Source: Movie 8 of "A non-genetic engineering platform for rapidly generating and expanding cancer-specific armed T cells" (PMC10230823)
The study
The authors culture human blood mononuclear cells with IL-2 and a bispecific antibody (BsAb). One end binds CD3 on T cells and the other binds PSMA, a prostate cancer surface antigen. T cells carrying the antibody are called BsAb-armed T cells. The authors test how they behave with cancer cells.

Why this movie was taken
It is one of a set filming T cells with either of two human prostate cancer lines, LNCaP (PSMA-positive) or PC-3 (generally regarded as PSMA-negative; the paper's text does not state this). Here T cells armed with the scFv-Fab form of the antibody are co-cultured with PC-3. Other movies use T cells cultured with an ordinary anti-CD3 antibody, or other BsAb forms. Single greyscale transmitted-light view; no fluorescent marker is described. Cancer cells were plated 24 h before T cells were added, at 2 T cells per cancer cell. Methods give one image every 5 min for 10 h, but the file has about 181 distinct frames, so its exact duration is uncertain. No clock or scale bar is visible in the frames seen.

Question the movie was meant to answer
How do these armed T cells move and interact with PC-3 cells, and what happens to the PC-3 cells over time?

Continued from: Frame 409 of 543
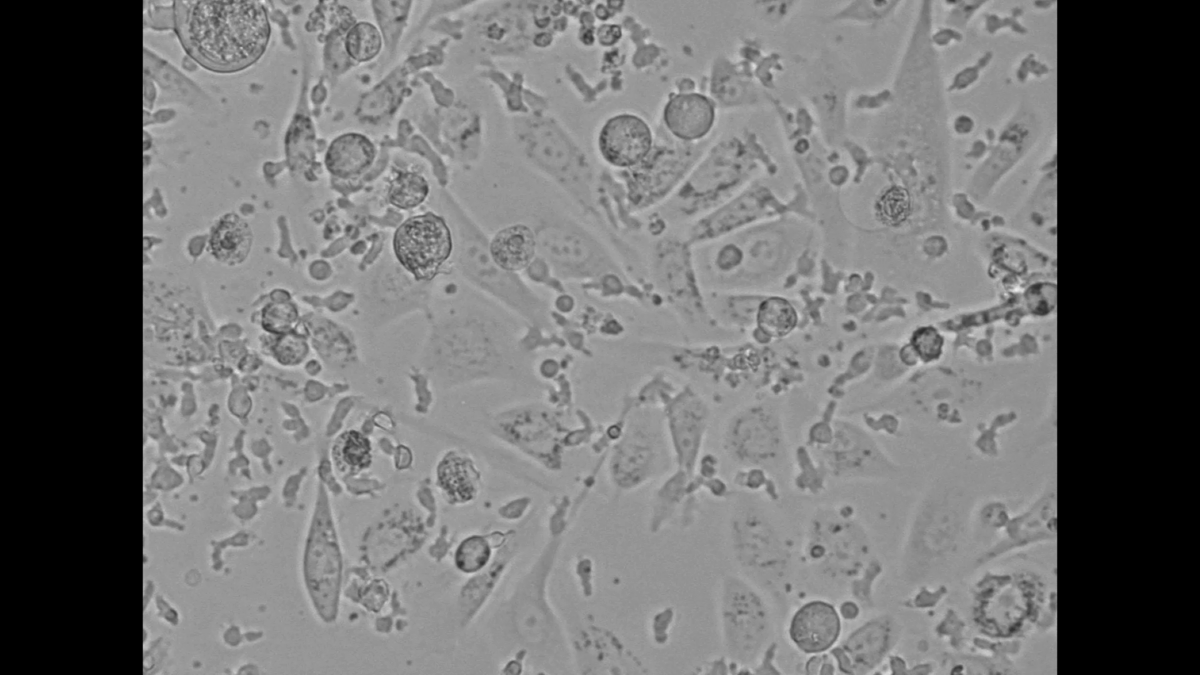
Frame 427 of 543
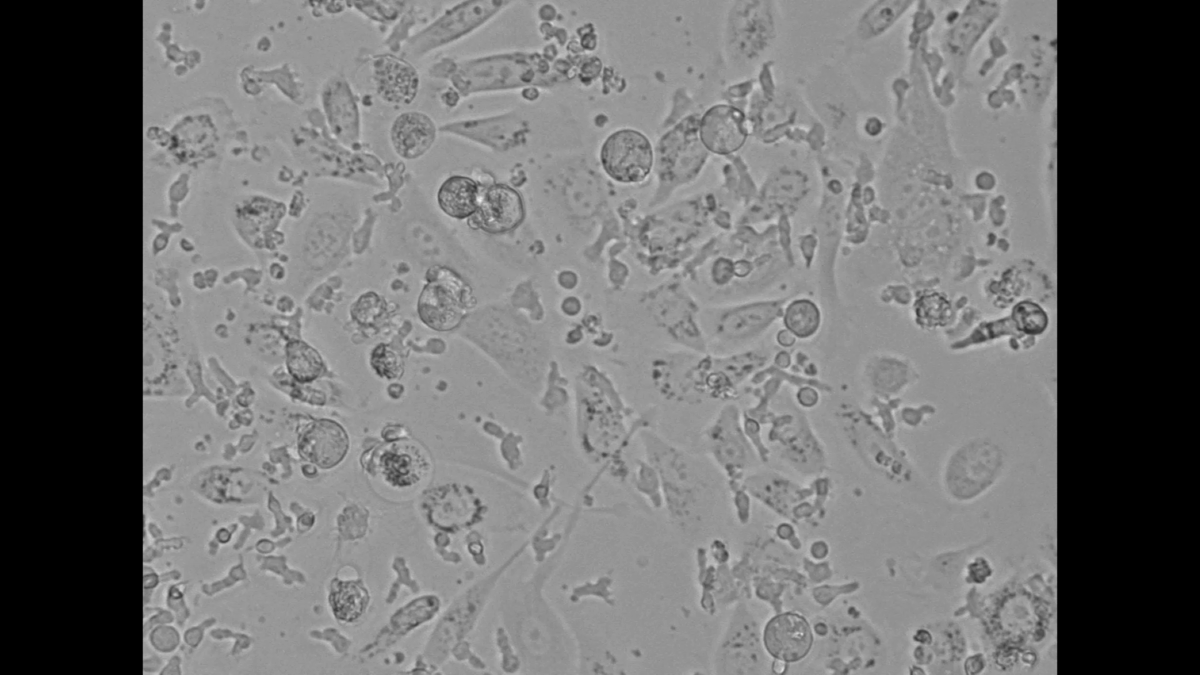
The large granular cell that contracted and blistered earlier is now dividing: it drifts slightly, becomes furrowed, then resolves into two touching, nearly equal round bodies. The time from contraction to cleavage, about ten recorded images, would be some 50 minutes at one image every 5 minutes, a plausible length for mitosis. Blebbing can accompany cytokinesis, so neither its contraction nor its blisters prove death. Apoptotic fragmentation remains possible until the halves respread or decay.

The small round lower-left cell lengthens back into an attached spindle, so it is alive, and another spindle lies beside it, possibly its sister. Its spindle neighbour does the reverse, shortening into a smooth sphere as in mitotic rounding, but later gains a ragged edge, leaving stress possible.

Swelling and lysis continue in other corpses. The one with folded scraps raises a new thin balloon, so some membrane could still hold water and its rupture was not complete. Another ballooned corpse drifts through and ends as a bare core, consistent with bursting. T cells remain polarised and scattered, with no lasting cluster before these changes.

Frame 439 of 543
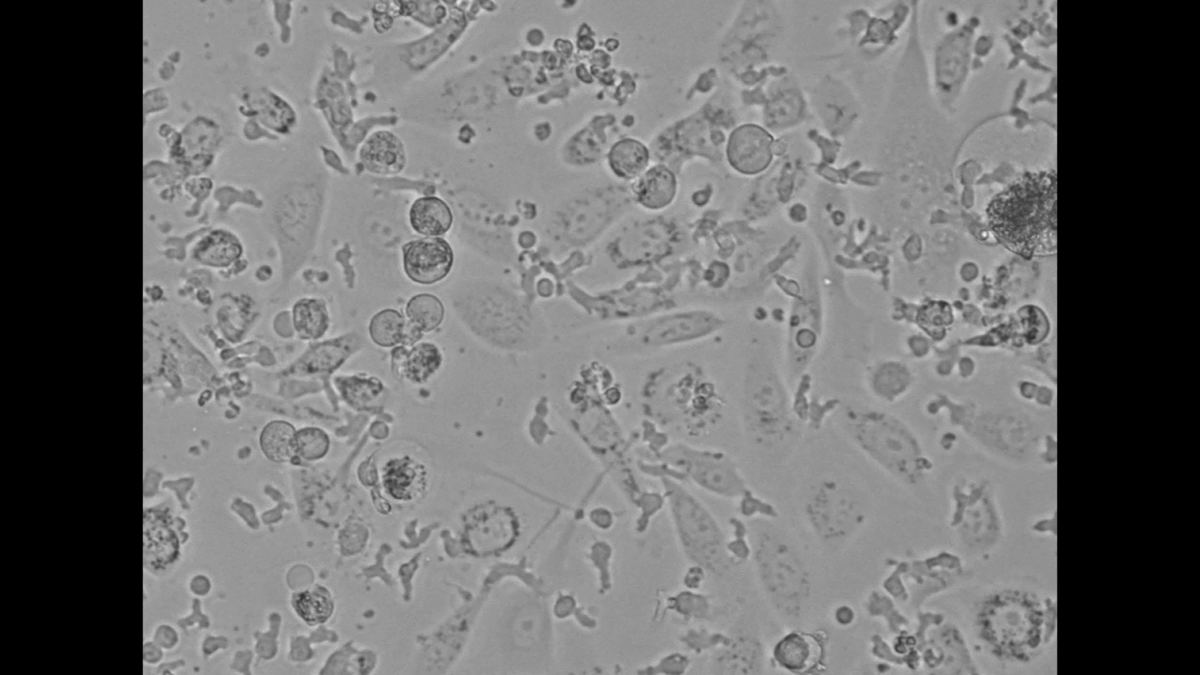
Several PC-3 cells appear to divide almost together, so at least part of the population is still cycling among the armed T cells. Four rounded cells become touching, nearly equal pairs: three on the left and one near the top centre. The clearest pair is a granular one on the left, which separates and then flattens into two attached cells, as daughters do when they rebuild adhesions. Two of the other pairs blister as they pinch and then smooth out, which fits cortical blebbing during cytokinesis better than apoptosis. The last interval's furrowed pair also becomes smoother and more equal, strengthening division, but it has not respread.

Corpse breakdown continues. A shrunken body on the left inflates a very wide, thin membrane that then disappears, leaving a dense core, probably by bursting. A huge ballooned mass also appears at the right edge, probably drifting in already dead.

T cells remain polarised and scattered; nearby divisions argue against effective general killing.

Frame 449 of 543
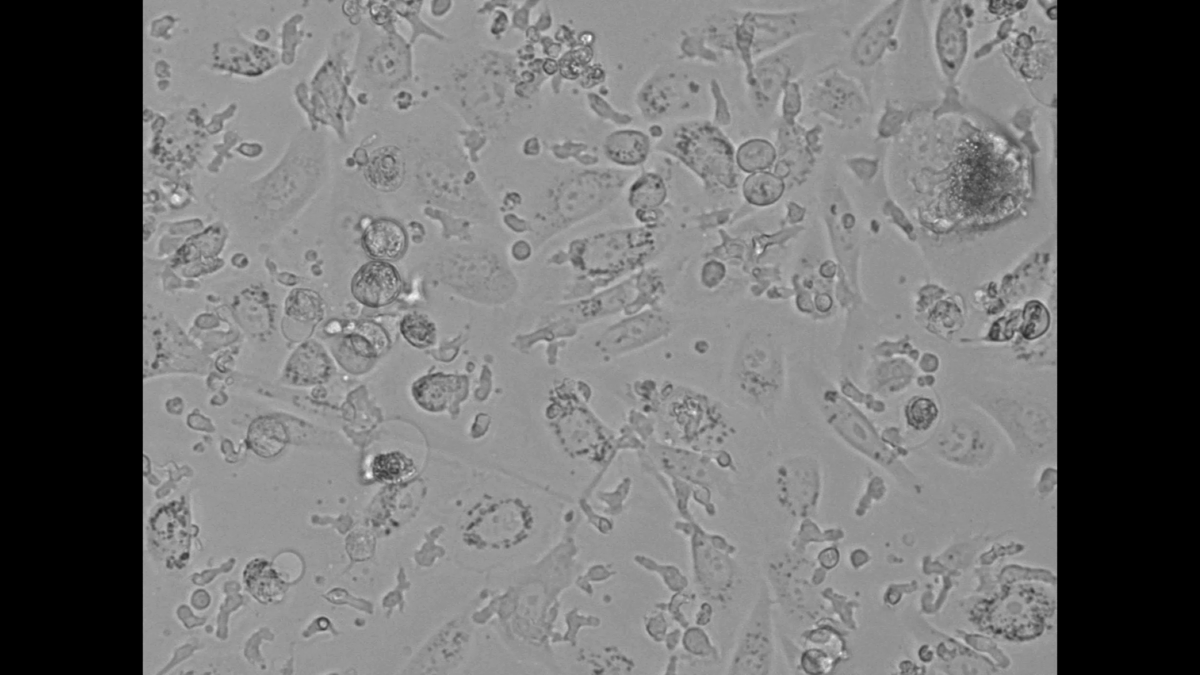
PC-3 cells are still completing division among the armed T cells. The large smooth sphere toward the upper right stays round for most of the interval, then becomes two touching, equal smooth bodies, as in cytokinesis after mitotic rounding. The top-centre pair separates and its members become oval, probably early respreading, which strengthens the division reading. One left-hand pair overlaps, then gives way to a round body beside a flatter extension, so one daughter may be respreading. The larger coarse pair stays round, and its fate is open.

The huge mass from the right edge drifts fully into view, much larger than a typical PC-3 cell here. Its clear balloon looks filled with granular texture at the end; because the mass is loose and rolling, a new view across its dense core explains this as well as a rupture would. Its origin, a giant cell or a fused clump, is unknown. A left-hand corpse inflates another wide membrane.

T cells remain polarised and scattered. Some touch the huge mass, but it was already ballooned, so this does not show that they killed it.

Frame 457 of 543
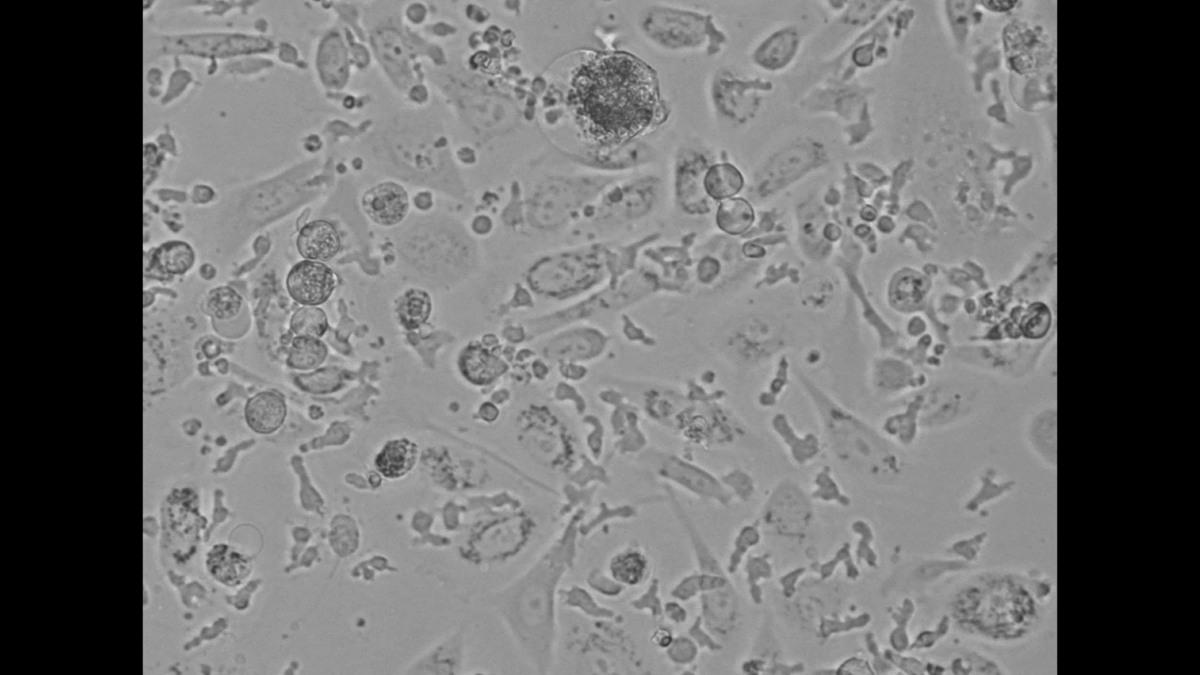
Among the armed T cells, PC-3 division is moving into respreading while dead cells drift and fall apart. The older top-centre pair keeps flattening: the member that was still a smooth sphere now lies low against a spread neighbour, strengthening division. The newer smooth pair stays equal, round and joined even when the huge mass passes against it, so abscission and re-adhesion are probably still ahead. A clear circle appears on one half, either a bleb or an overlying body.

The huge mass rolls across the upper field, clearly unattached, and shows a thin, smooth balloon around its dense core, so its membrane still holds.

The widest left-hand balloon disappears, leaving a bare core, consistent with bursting. The coarse left-hand pair drifts without respreading, so its fate stays open, and the round body I thought was beside a respreading daughter is now a lone sphere, weakening that reading. T cells remain dispersed and polarised, with no new attached-cell collapse evident.

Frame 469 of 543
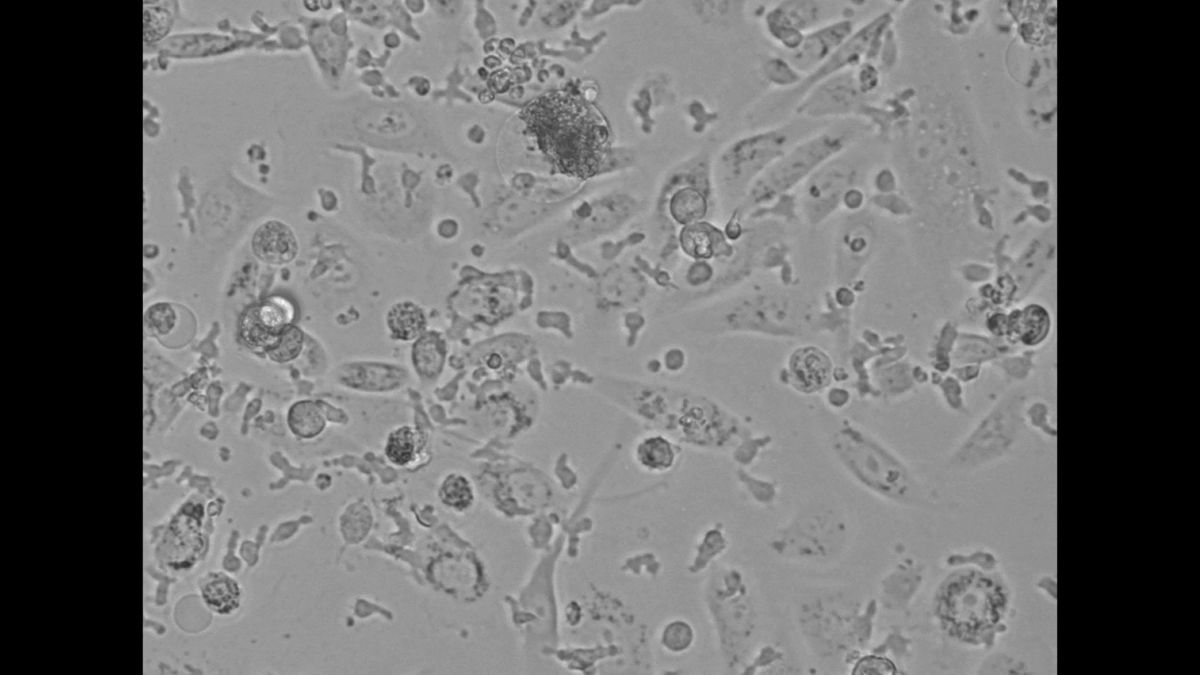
Another attached PC-3 cell loses its grip: the spindle just right of centre first narrows and darkens, then contracts quickly into a dense body with an irregular rim, much smaller than the spread cell. The speed and shrinkage favour apoptosis-like collapse, but it does not bleb strongly, so reversible rounding or mitotic entry remain possible. T cells pass nearby without gathering on it beforehand, so the trigger is unproven.

Two other granular PC-3 cells contract more slowly while staying attached. The lower-right one draws into a compact disc with granules ringing a clear centre, and the central one shortens as it shifts left. T cells lie along both margins by the end, but contraction began before that contact was obvious.

The smooth pair still has not respread, so its division is incomplete or stalled. The coarse left-hand spheres have piled up, one lifted out of focus, showing weak adhesion. The huge mass rolls with its balloon intact; T cells otherwise stay dispersed and polarised.

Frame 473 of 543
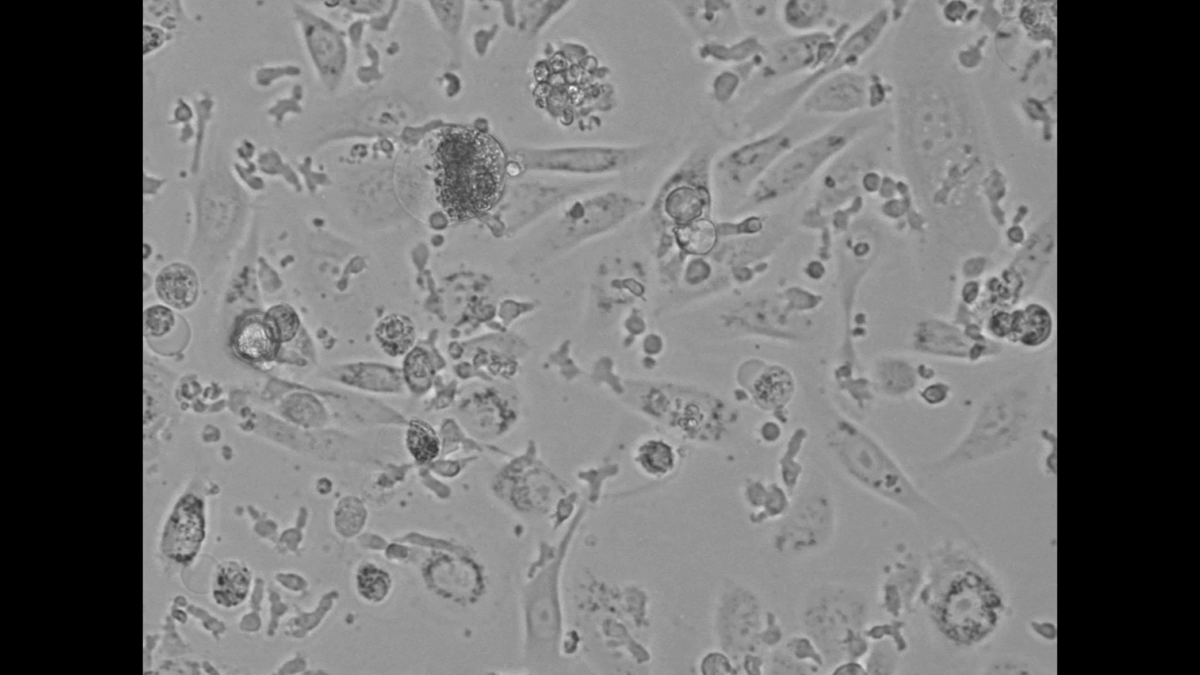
Attached PC-3 cells are still recovering and contracting side by side. On the left, the lone smooth sphere is replaced by a flattened cell with a clear nucleus, alongside another long, thin cell. This fits respreading of the sphere and revives my earlier idea of a recovering daughter. The change takes one recorded step, about 5 minutes if the stated interval applies, which is fast for respreading, so the sphere may instead have moved off a cell already flat beneath it. The lower-right granular disc now shows a thin fringe beyond its granules, favouring re-extension over death.

One half of the smooth upper-right pair turns clear and glassy, as in ballooning; this weakens the division reading. A granular sphere right of centre raises a small balloon, and a granular cell at far left contracts into a dense oval. The recently collapsed spindle neither blebs nor respreads.

T cells have almost all moved but form no lasting cluster; displacement on this scale between successive images is usual here and marks them as fast crawlers. Small round bodies edge the huge mass, which was already dead.

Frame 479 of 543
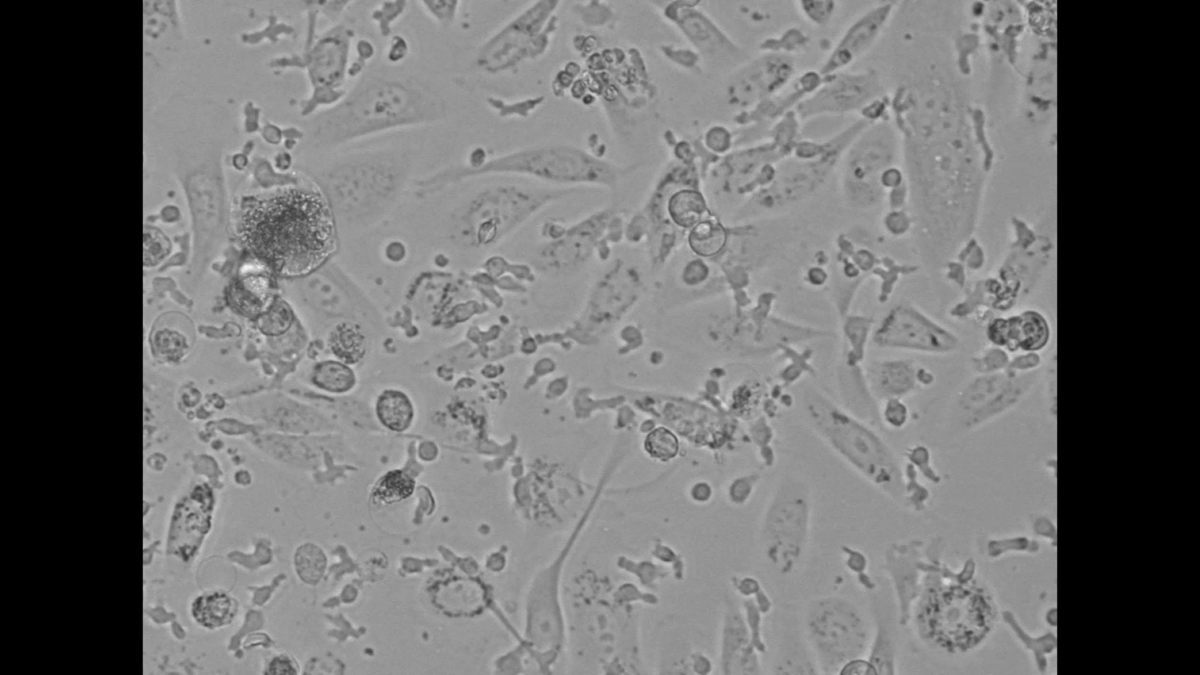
Corpses keep swelling and drifting while surviving PC-3 cells remodel. The granular sphere right of centre expands its small balloon, then overlaps an attached neighbour and looks like a loose patch of granules, so rupture is possible but the overlap hides its outline. The dense body left of centre now raises its own thin membrane, so it is probably entering secondary necrosis. The grape-like cluster near the top also loosens further.

Nearby, an attached left-hand spindle shortens into a smooth oval without blistering, so mitotic entry and stress both remain possible. The collapsed spindle right of centre becomes a smoother, more regular sphere, making my apoptosis-like reading less secure, though it remains small. The glassy half of the upper-right pair again resembles its partner, apart from a clear internal vesicle or overlying bleb, so ballooning is less certain; neither half respreads.

Below centre, a PC-3 cell stretches a long thin process among T cells that stay polarised and mobile, without a lasting cluster at any of these cells.

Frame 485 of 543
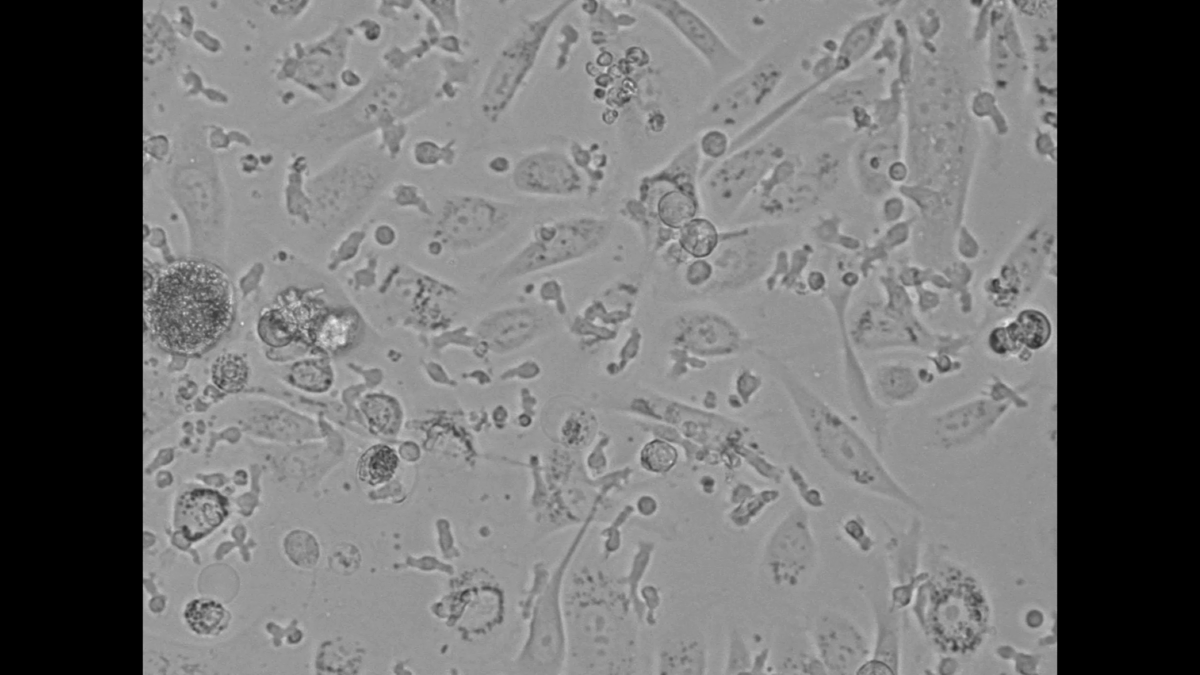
The piled coarse spheres on the left now look more like dying PC-3 cells than unfinished daughters. The pile first shows two overlapping, mostly smooth bodies with small blisters at one end, then a large grape-like mass between a smooth sphere and a body lifted out of focus. That fits late apoptotic blebbing, though drifting debris could add to the cluster.

Shape changes in attached cells remain partly reversible. The left-hand oval loses its smooth outline and seems to flatten, favouring recovery over mitosis, with T cells against it. A spindle in the upper centre withdraws its long tail and becomes a compact granular oval without blistering; migration or early rounding would both fit.

The granular corpse right of centre drifts left as a compact core inside a thin balloon, so its membrane still holds. T cells gather over an angular PC-3 cell at right, which stays spread; elsewhere they remain mobile and scattered.

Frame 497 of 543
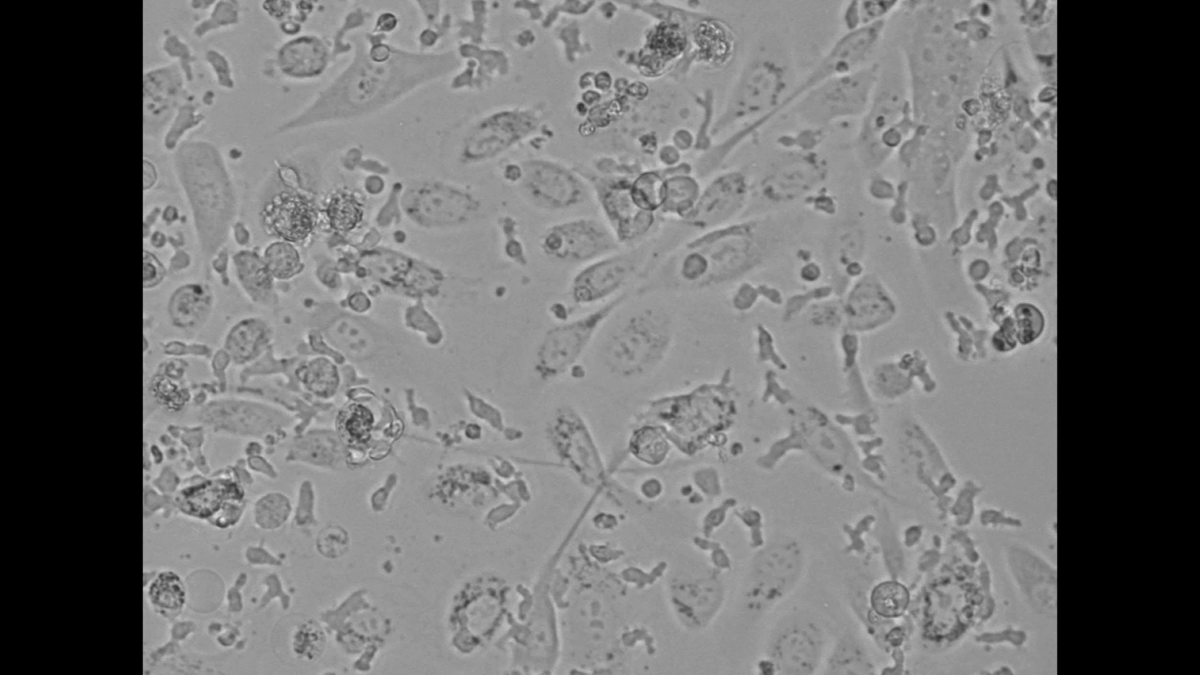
PC-3 cells are still dying or retracting one at a time while most neighbours stay attached. The left-hand pile opens out: its grape-like mass resolves into two closely joined blistered bodies, which then part, leaving a smooth sphere beside them. Blisters coat both bodies throughout, which supports apoptotic blebbing. Blebbing also accompanied divisions here, so late cytokinesis stays possible unless they continue to decay.

Right of centre, the long granular cell beside the smooth sphere draws in its ends over several frames and becomes a thick, ragged mass. T cells and round bodies lie along it beforehand and nearby cells remain attached, so a T-cell hit is possible. Slow retraction without clear blebbing could equally be stress or shape change.

The ballooned left-hand corpse crumples its membrane and then surrounds its core with several folded vesicles, as in repeated swelling and partial rupture. Two dense ballooned bodies near the top probably drifted in already dead.

The smooth upper pair still does not respread, making stalled division likelier. T cells stay mostly polarised and scattered.

